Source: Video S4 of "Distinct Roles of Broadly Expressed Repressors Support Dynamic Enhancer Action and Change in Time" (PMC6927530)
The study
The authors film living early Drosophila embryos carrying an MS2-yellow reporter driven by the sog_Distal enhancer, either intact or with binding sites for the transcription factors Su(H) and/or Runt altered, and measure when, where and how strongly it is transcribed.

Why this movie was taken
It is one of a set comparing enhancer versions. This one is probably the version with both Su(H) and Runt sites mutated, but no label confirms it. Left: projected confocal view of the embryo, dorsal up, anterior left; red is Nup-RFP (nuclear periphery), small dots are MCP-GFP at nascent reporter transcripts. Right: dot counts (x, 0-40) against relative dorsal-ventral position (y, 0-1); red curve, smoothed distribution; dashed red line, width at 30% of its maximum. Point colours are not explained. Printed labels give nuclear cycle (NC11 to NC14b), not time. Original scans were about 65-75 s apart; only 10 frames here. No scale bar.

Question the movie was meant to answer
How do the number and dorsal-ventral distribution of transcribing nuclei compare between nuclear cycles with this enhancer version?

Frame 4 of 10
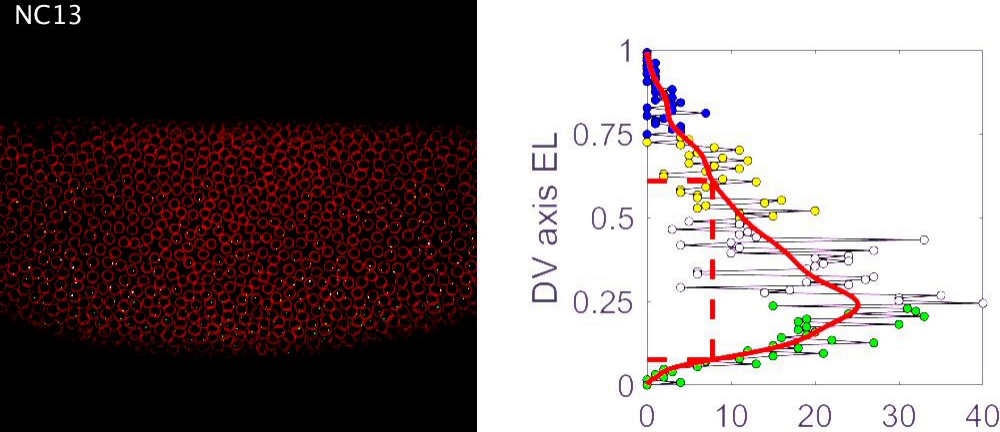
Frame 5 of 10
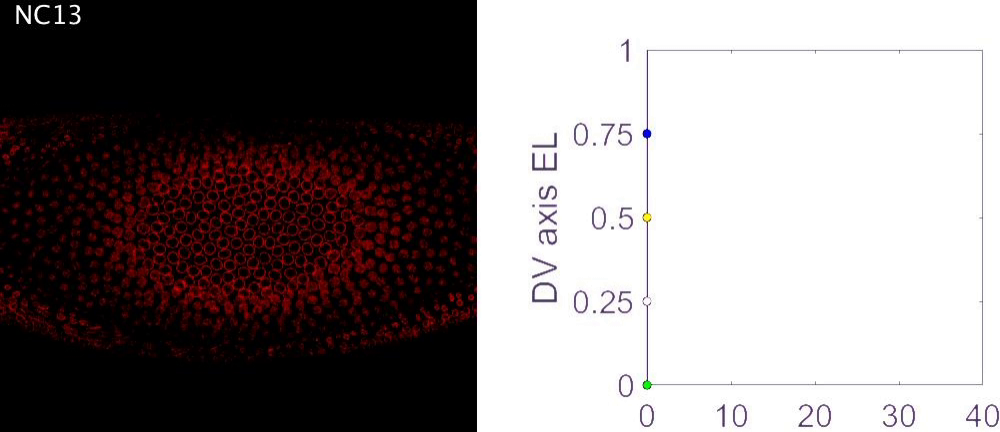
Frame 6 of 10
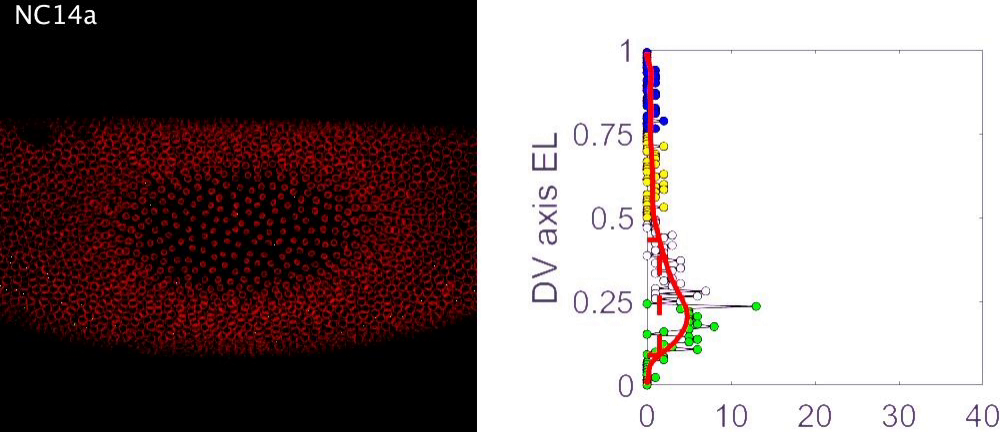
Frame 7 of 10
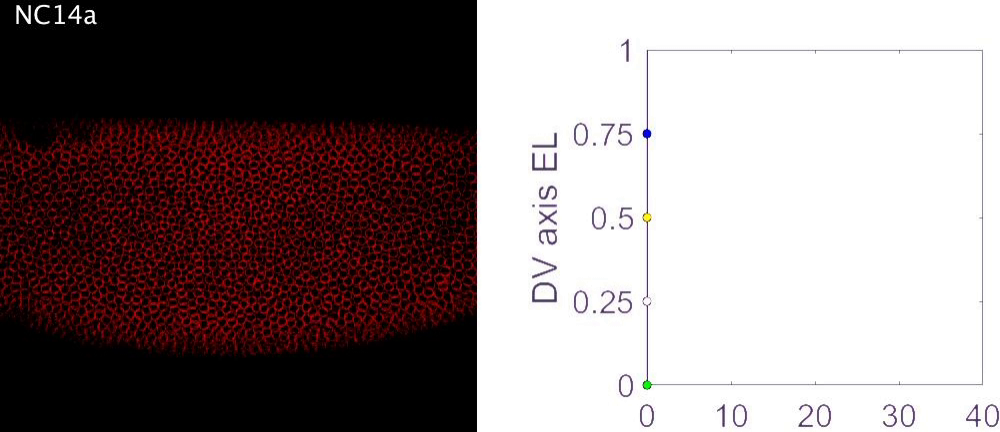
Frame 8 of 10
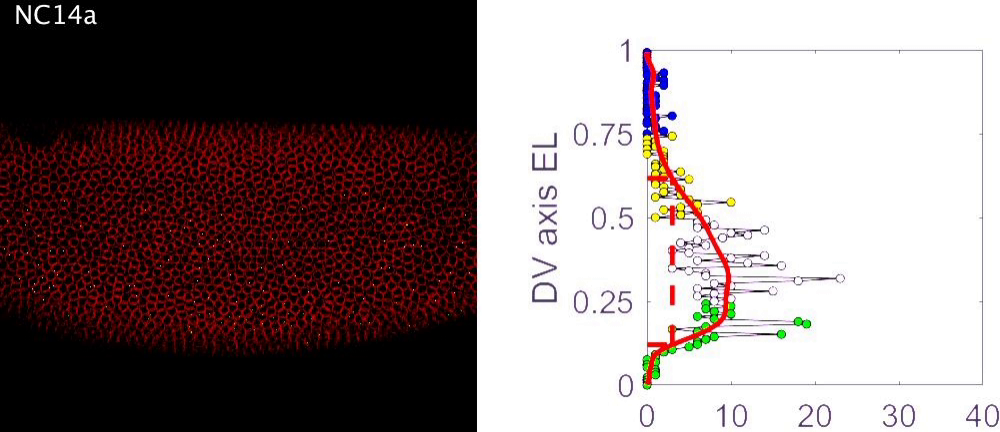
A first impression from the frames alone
Output is highest in NC13 and settles at little more than a third of that in NC14, although the nuclei have roughly doubled. Seen: the smoothed peak is about 25 in NC13 (frame 4), then about 9.5, 8.5 and 9 in frames 8-10, while Nup-RFP rings become denser. The active fraction of loci therefore falls more than the raw counts suggest. The notes report no such drop in the probable intact-enhancer embryo. Known: Runt is reported to change from repressor to activator on this enhancer in NC14. Inference: losing the Runt site could release NC13 and starve NC14 through the same site, with Su(H) loss adding to the early excess. Alternatives are one NC13 sample taken at a burst-synchronised maximum, bleaching, limiting MCP-GFP, weaker dots in deeper columnar nuclei, or a different roll of the embryo.

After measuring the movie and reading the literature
Reporter activity falls after the thirteenth nuclear division cycle
In this one fly embryo a reporter gene is clearly more active in one scan of nuclear cycle 13 than in three later scans of cycle 14, but the paper already prints the contrast, and its averages over four to six embryos show only a small drop in active nuclei for this enhancer.

Two tests come first. Peak-aligned full-rate traces from several double-mutant embryos are missing and cannot be made from these files. A whole-embryo per-nucleus count for every genotype was not run. Claims about cause are therefore inference.

What is seen: one embryo, one informative NC13 scan, three late NC14 scans. Its traces match the double-mutant panels of Fig 4E. The smoothed peak is 25.4, then 9.7, 8.5 and 9.3. My own detector finds 210 dots, then 120, 98 and 94. Nuclei rise 2.15-fold in a fixed field, so dots per nucleus fall from 0.56 to 0.12-0.15. No bleaching or roll is evident.

The size is less certain. At a lower threshold the fall in a fixed field is only 1.4-fold, so faint NC14 dots contribute. The plotted peak exceeds the nuclei available per bin, and in this movie plotted totals follow bright pixels better than dots. NC13 dots are larger, as Fig 3H shows. In dSu(H) dot number fits the plot better, so I do not generalise this.

Is it specific? The raw peak falls in 0 of 3 other genotype movies. The per-nucleus fraction does fall in presumed wild type, from 0.23-0.28 to 0.06-0.09. The fixed-field values for the two single mutants are unreliable because their domains shift dorsally, but their whole-image dot maxima also fall (304 to 247; 157 to 139) as nuclei are expected to double. A per-nucleus decline thus appears ordinary. This embryo's decline, about fourfold, is steeper than the two- to threefold elsewhere, which speaks against my reading and leaves a specific effect possible at 15%.

The Runt explanation is not supported here. The authors' averages (four embryos at nc13, six at nc14) give about 310, 300 and 275 active nuclei for the double mutant, against 298, 260 and 260 for wild type. The presumed dRun movie shows no raw fall. The movie also ends before nc14c, where the paper places its key drop. The Su(H) part has some support, as larger nc13 dots appear whenever Su(H) sites are lost. The averages include low scans, so they could hide a brief higher peak.

The contrast is already printed in Fig 4E, frame 4 as nc13 and the frame 8 trace as nc14b, although the movie labels frame 8 NC14a. The general nc13 maximum is in Fig 3F and the text. PMC11545809, the nearest other paper opened, reports weaker nc14 transcription without Su(H) sites, with Run intact. Only the per-nucleus form is new, and that is a simple derivation.

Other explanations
A. Losing the Runt site releases NC13 and starves NC14. For: Fig 3F dRun is above wild type in nc13 and falls through nc14; the paper proposes a Run switch; Fig 3H shows larger nc13 dots when Su(H) sites are lost, which fits the Su(H) part of the idea. Against: double-mutant averages are about 310, 300, 275 (nc13, nc14a, nc14b; wild type 298, 260, 260; read from graph), so neither a clear NC13 excess nor a strong nc14a-b fall; 1 of 1 presumed dRun movie has no raw fall (11.1 to 13.7). The movie ends in NC14b, before the nc14c drop that the paper uses for the switch. About 12%.
B. Bleaching or phototoxicity: background and Nup-RFP stable. About 3%.
C. Limiting MCP-GFP: background stable, fewer dots in NC14; not directly measurable. About 3%.
D. Small or dim NC14 dots lost below threshold. For: 38 dots above threshold 70 in frame 4, 1-2 later; fall only 1.4-fold at threshold 20. Against: median brightness 54, then 51-53, and the fall persists at thresholds 25 to 50. A real contributor, size unknown, alone or mainly about 15%.
E. Embryo roll: outline and domain position little changed. About 2%.
F. Loose sub-stage labels: the frame 8 trace is NC14a in the movie and nc14b in Fig 4E; no effect on NC13 against NC14.

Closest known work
Nearest: PMC6927530 (source, opened as its supplied PDF): same embryo and contrast in Fig 4E, averaged counts in Fig 3F. Left as new: only the per-nucleus expression of the fall, a simple derivation.
PMC11545809 (passages read): sogD and dSu(H) at higher resolution; faster activation in nc13 and weaker, later nc14 transcription without Su(H) sites inside the normal domain. Differs: Run site intact.
PMC7417190 (passages read): sog_Distal MS2, nc13-nc14, Opa sites mutated, dRun at nc14C. Differs: no double mutant.
PMC12610212 (abstract opening only): prediction of active nuclei for sogD and dSu(H).
PMC5152799 (abstract opening only): hunchback MS2 in short cycles.

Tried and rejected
Bleaching and embryo roll: no sign. Pure threshold effect: not the whole fall between thresholds 25 and 50, but the fall shrinks to 1.4-fold at 20 and vanishes in the total at 15. Counting plot bins from stem crossings failed (5-16 rows); bin size is from Methods. Pixel counting as a general property of the plots: not clearly supported. Fixed-field fractions in dSu(H) and dRun: not reliable, because the domain shifts dorsally and nuclei are undercounted in dim frames. A whole-embryo per-nucleus count in all movies was not run and no calls remain.

